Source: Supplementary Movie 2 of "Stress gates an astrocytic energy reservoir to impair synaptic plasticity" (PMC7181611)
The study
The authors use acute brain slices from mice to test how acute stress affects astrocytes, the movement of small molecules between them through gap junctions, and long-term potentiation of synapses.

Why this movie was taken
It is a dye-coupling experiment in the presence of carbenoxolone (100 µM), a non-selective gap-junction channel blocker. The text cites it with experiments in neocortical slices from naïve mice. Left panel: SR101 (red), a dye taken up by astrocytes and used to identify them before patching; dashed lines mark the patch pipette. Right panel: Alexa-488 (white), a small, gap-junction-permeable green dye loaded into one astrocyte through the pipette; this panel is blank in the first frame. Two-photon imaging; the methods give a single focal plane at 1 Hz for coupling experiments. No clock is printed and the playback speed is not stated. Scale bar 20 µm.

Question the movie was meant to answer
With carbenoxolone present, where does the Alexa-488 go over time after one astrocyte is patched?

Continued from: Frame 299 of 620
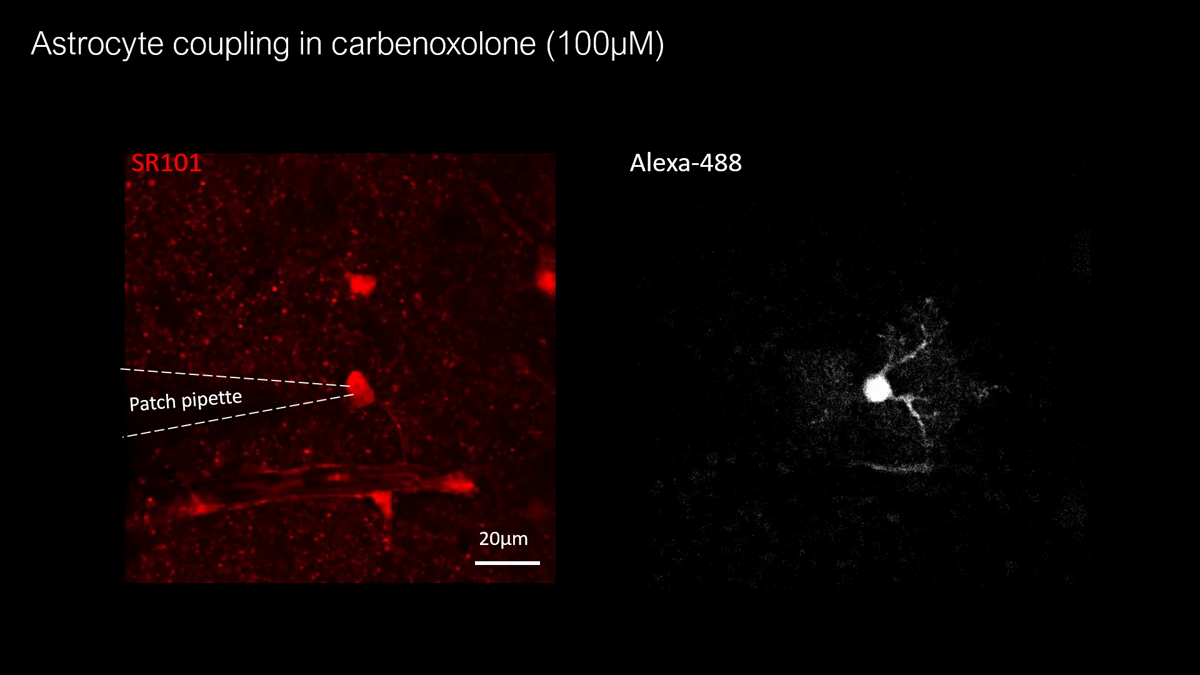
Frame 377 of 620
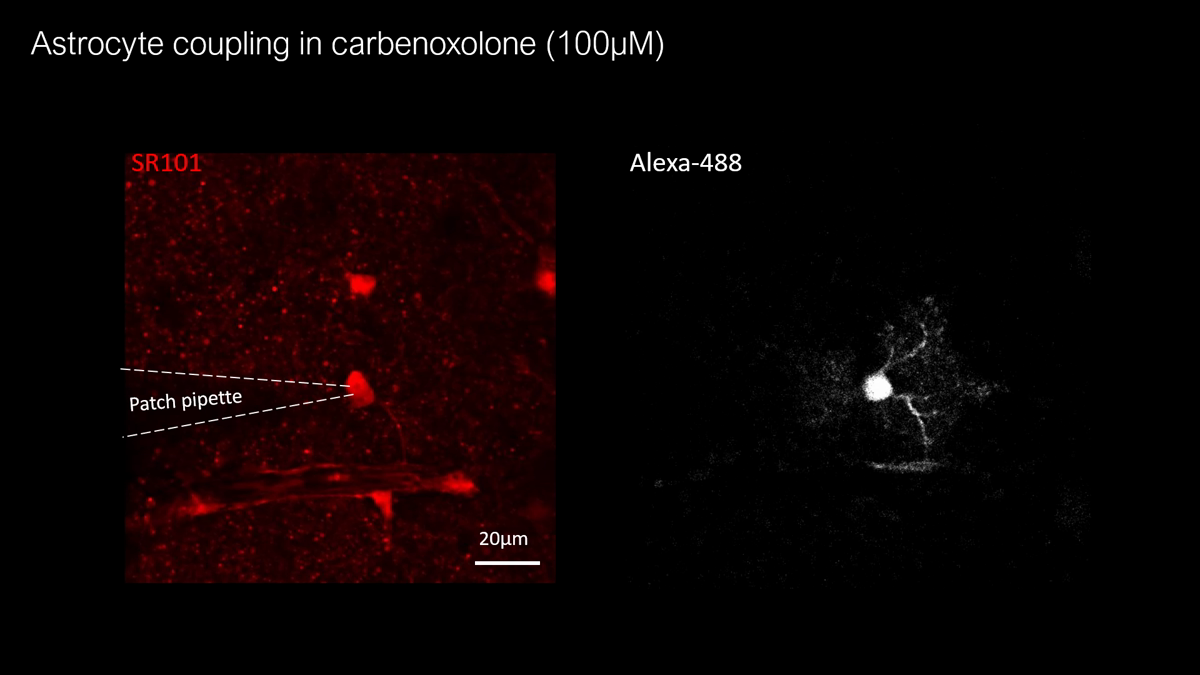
The patched astrocyte seems close to a steady distribution of Alexa-488: its labelled territory stays the same size while its internal links become easier to follow. The vessel-ward branch now meets the endfoot in an almost unbroken line, confirming that the perivascular label belongs to this cell. The endfoot also shows a few micrometres past that junction, while its opposite tip fades. A second branch emerges near the soma toward the twigs beside the outward trunk, as that trunk dims. These paired gains and losses suggest slow focal drift through a filled, three-dimensional cell more than new filling or process growth.

The arbor's edge does not advance, and the patch opposite the pipette neither spreads nor resolves into a soma. The mapped neighbour stays dark, as does the SR101-positive body lying just beyond the endfoot. A plateau without recruited cells is what effective carbenoxolone block should produce, though very weak transfer or coupled cells outside this plane could go unseen.

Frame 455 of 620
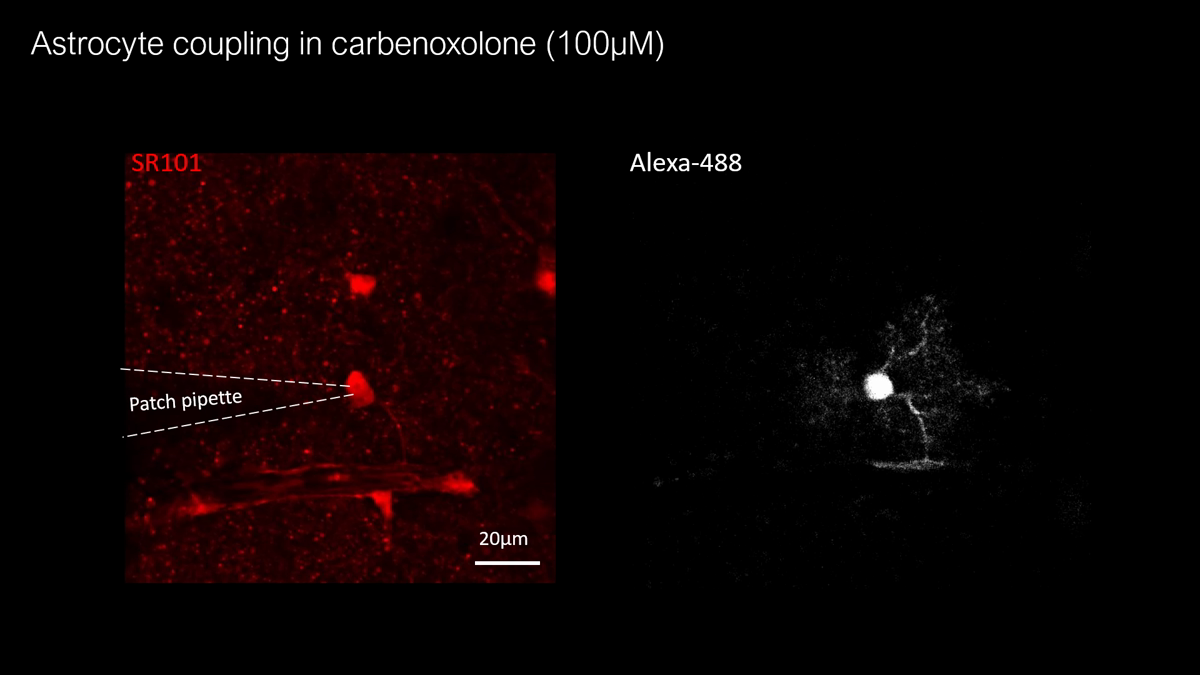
The patched astrocyte holds its Alexa-488 in a stable territory, with its endfoot now joined to the soma without a visible gap. The vessel-ward branch runs straight into the perivascular line and spreads both ways along the vessel, like an inverted T, over roughly 25 µm. The junction sharpens while the base of the outward trunk fades and breaks up.

The soma and branches dim slowly until about frame 437, then brighten together within about a dozen frames, while the endfoot's side away from the pipette does the reverse, gaining and then losing signal. Such opposite, reversible changes fit a drifting focal plane that is partly corrected, better than new filling, although some further loading of the endfoot is possible.

In other work, astrocyte endfeet carry large connexin plaques and form networks around vessels (PMC4313713). Here the label tapers away at both ends without advancing to the SR101-positive body farther along, and the mapped neighbour stays dark. The soma remains bright, so dye supply is not obviously failing. Prolonged confinement adds modest support for carbenoxolone block, but without a drug-free comparison it cannot show that these cells were coupled beforehand.

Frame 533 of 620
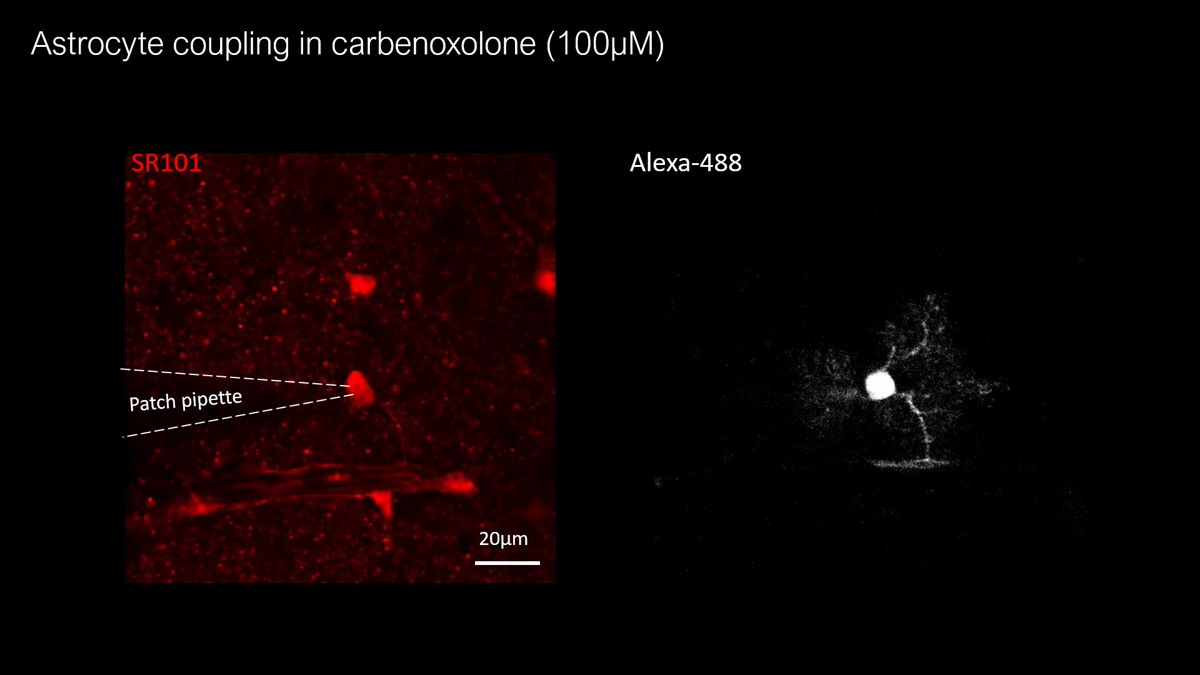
The patched astrocyte keeps its Alexa-488 within the same territory, while the focal plane samples different slices of the filled cell. Its soma, branches and arbor dim gradually, and meanwhile the endfoot seems to lengthen on the side away from the pipette, from about 24 to 29 µm by frame 509. Then, within about a dozen frames, the soma's bright outline grows by some 40%, the vessel-ward branch and outward trunk recover, and the endfoot's extra length disappears. Opposite changes that reverse together fit focal drift followed by a correction or tissue shift. They argue against new filling, soma swelling, or dye creeping along the vessel into another cell.

On the pipette side, a diffuse band now bridges much of the dark gap between soma and arbor. It lies along the pipette axis, and a far fainter glow continues on that axis beyond the arbor, 25–40 µm from the soma. Dye inside the pipette, slightly out of focus, is therefore a likely source, overlying real arbor; the earlier gap is weaker evidence against leak.

The mapped neighbour and the SR101-positive vessel bodies stay dark. Even with the soma and main branches bright again, no second cell appears, as expected if carbenoxolone is blocking the junctions.

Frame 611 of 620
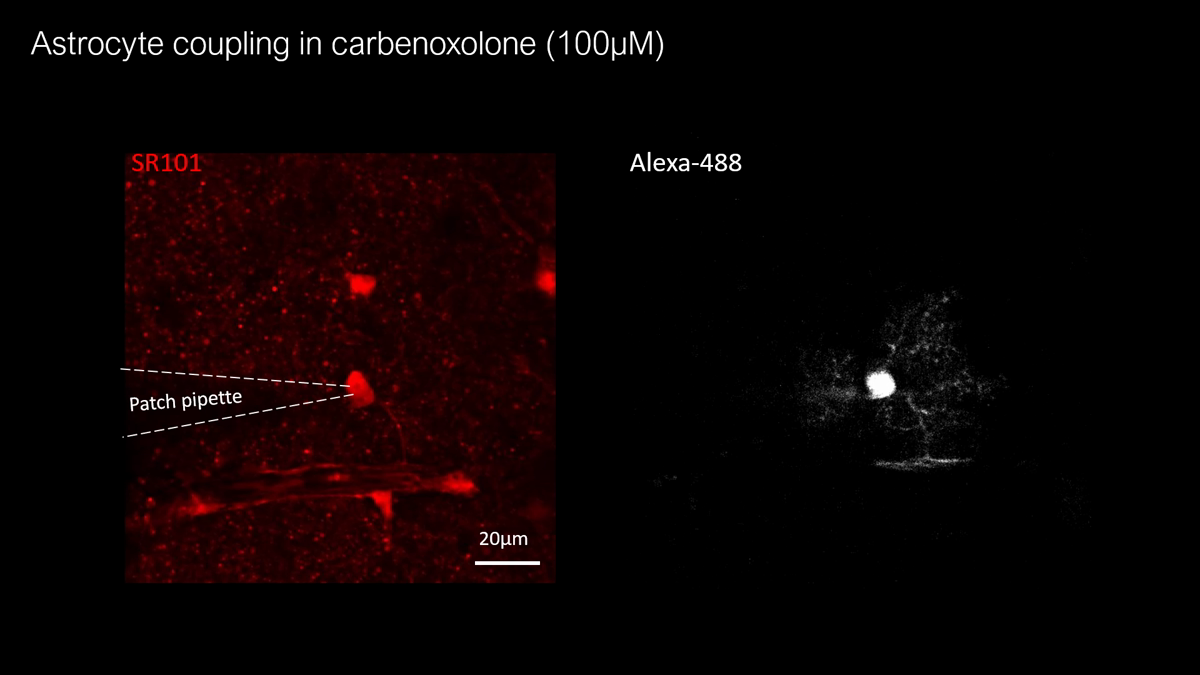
The patched astrocyte still confines its visible Alexa-488 to one cell's territory as the recording nears its end. The outward trunk gradually breaks up, the vessel-ward branch thins and detaches visually from the bright soma, and a fine curved branch emerges between soma and vessel. These opposite changes fit renewed focal drift through an already filled arbor, rather than process retraction or growth.

The endfoot's arm on the side away from the pipette again extends several micrometres, to about 30 µm overall, brightens strongly and resolves into overlapping strands. The same stretch appeared and vanished with the previous focal swing, so this is very probably another part of the same perivascular sheet returning to focus. Its tip comes within several micrometres of the SR101-positive body on the vessel. Some further filling cannot be excluded, but slight transfer into an adjoining endfoot is now a less likely explanation, and no rounded body fills.

The opposite neighbour also stays dark. With carbenoxolone present, dye reaches the patched cell's branches, fine arbor and endfoot without detectably recruiting a second soma. That is consistent with junctional block, although proving it requires the drug-free comparison.

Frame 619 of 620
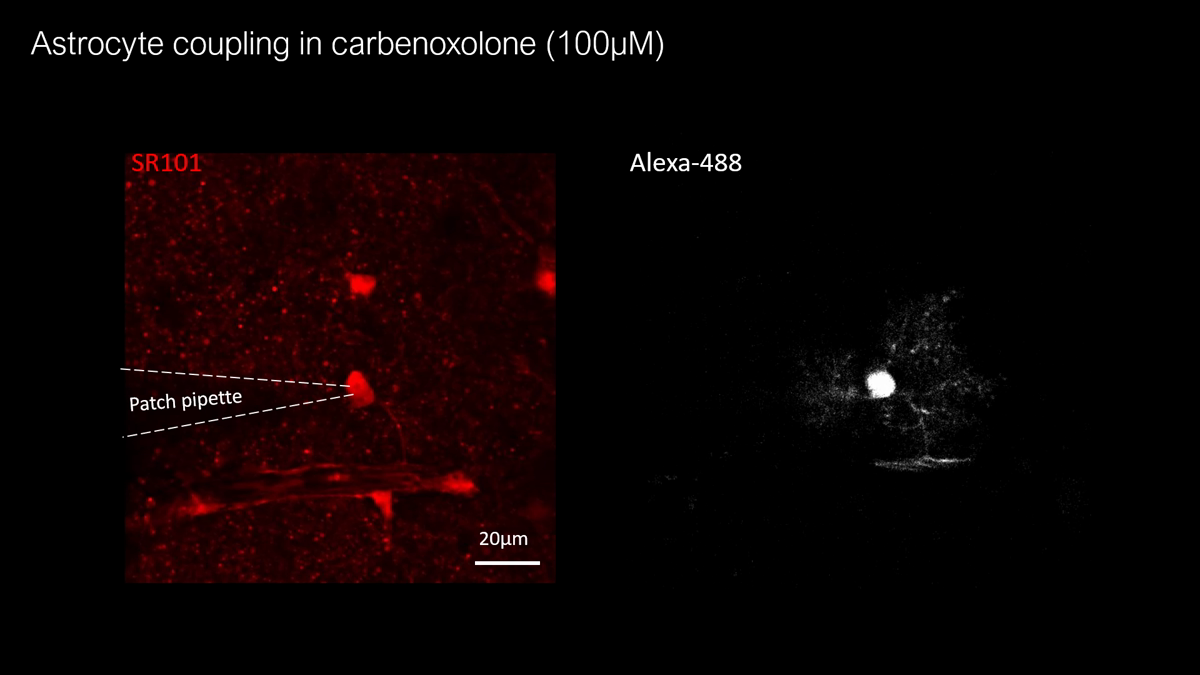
The patched astrocyte does not visibly change over these last frames: Alexa-488 still fills its soma, the vessel-ward branch, the perivascular endfoot and a fine arbor with the same outer limits. Individual twigs flicker in brightness, but none shifts lastingly. The endfoot keeps its length of about 30 µm and gains no ground toward the SR101-positive body beyond its tip, although so short an interval cannot exclude slow transfer there.

The movie therefore ends with dye throughout one astrocyte and no second soma detectably labelled, including the mapped neighbour about 30 µm away. Because dye reached the distal arbor and endfoot, where junctions with other astrocytes are expected, poor loading is an unlikely explanation, and carbenoxolone closing the gap junctions is the most probable one. The paper's companion recording without the blocker supports this: there, two SR101-positive somata about 47 µm from the patched cell become visible roughly a minute after loading and keep brightening. That is a different cell in a different field, so it cannot prove these neighbours were coupled, and weak transfer or coupled cells outside this plane would still be missed.

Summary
In other work, cortical astrocytes share small molecules through connexin 43 and 30 gap junctions. Here one SR101-labelled astrocyte is dialysed with Alexa-488 while carbenoxolone should close those channels. No clock is shown, so I give frame numbers.

The cell is undetectable in the dye channel through frame 21, and its soma is labelled at frame 23, probably just after membrane rupture. Diffusion then fills existing branches, and by frame 143 side branches and a fine surrounding haze, probably spongy arbor, appear. A perivascular line strengthens by frame 221 and visibly joins the soma through the vessel-ward branch by frames 377–455, identifying it as this cell's endfoot.

From about frame 299 the labelled territory barely expands. Soma and branches dim slowly and recover in quick steps near frames 440 and 520, while the endfoot's far arm does the opposite: it reaches about 29 µm by frame 509, shortens at the step, and reaches about 30 µm again by frame 611. This reversal points to focal drift rather than growth, retraction or dye advancing into another cell. At frame 619 no second soma is labelled.

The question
With carbenoxolone present, Alexa-488 goes from the pipette into the patched soma (frame 23), its branches (frames 29–143) and its perivascular endfoot (frames 221–455), and visibly stays within what looks like one astrocyte's territory to frame 619. The neighbouring SR101-positive soma about 30 µm away never rises above background. The SR101-positive bodies on the vessel and the soma at the field's edge only lose the faint glow that was there before loading.

The movie answers clearly where the detectable dye goes in this plane. Why it stays there needs a comparison, which the paper's companion movie supplies for another cell: without the blocker, two SR101-positive somata about 47 µm away become visible roughly a minute after loading. The present movie shows about 300 or more distinct images after loading, or about five minutes or more if taken at the stated 1 Hz, so too little time is an unlikely reason. Junctional block is the likeliest one, since dye also reached distal processes. Weak transfer, out-of-plane cells or a little dye in adjoining processes could be missed, and one recording of each kind does not establish the effect.

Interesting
1. The endfoot appears well after the main branches and resolves into overlapping strands. The thin connecting process may restrict exchange, making the endfoot a partly separate compartment. Confidence is low, because the focal drift seen later could also reveal it late. Volume imaging during loading, or photobleaching the endfoot and timing its recovery, would test this.

2. The fine arbor is uneven: a diffuse patch on the pipette side has a fairly abrupt outer edge and is partly separated from the soma by a darker gap. This could be a territorial boundary with a neighbour, or tissue excluded by an unlabelled cell body. Confidence is moderate for arbor, low for the cause. The band that later crosses the gap lies on the pipette axis and continues faintly beyond the arbor, so it probably includes dye in the pipette. Filling adjacent astrocytes with different dyes and labelling nuclei would test it.

3. Rounded perivascular bodies glow before loading and fade as the astrocyte brightens. The fading is shared by the background across the field, starts before loading (frames 3–17) and also occurs in the companion movie, so it is not a response of these bodies. They may be autofluorescent cells, perhaps macrophages or pericytes containing lipofuscin, that bleach. Confidence is moderate for autofluorescence, low for identity; display settings could exaggerate the fading. Dye-free spectral imaging and CD206 or PDGFRβ staining would help.

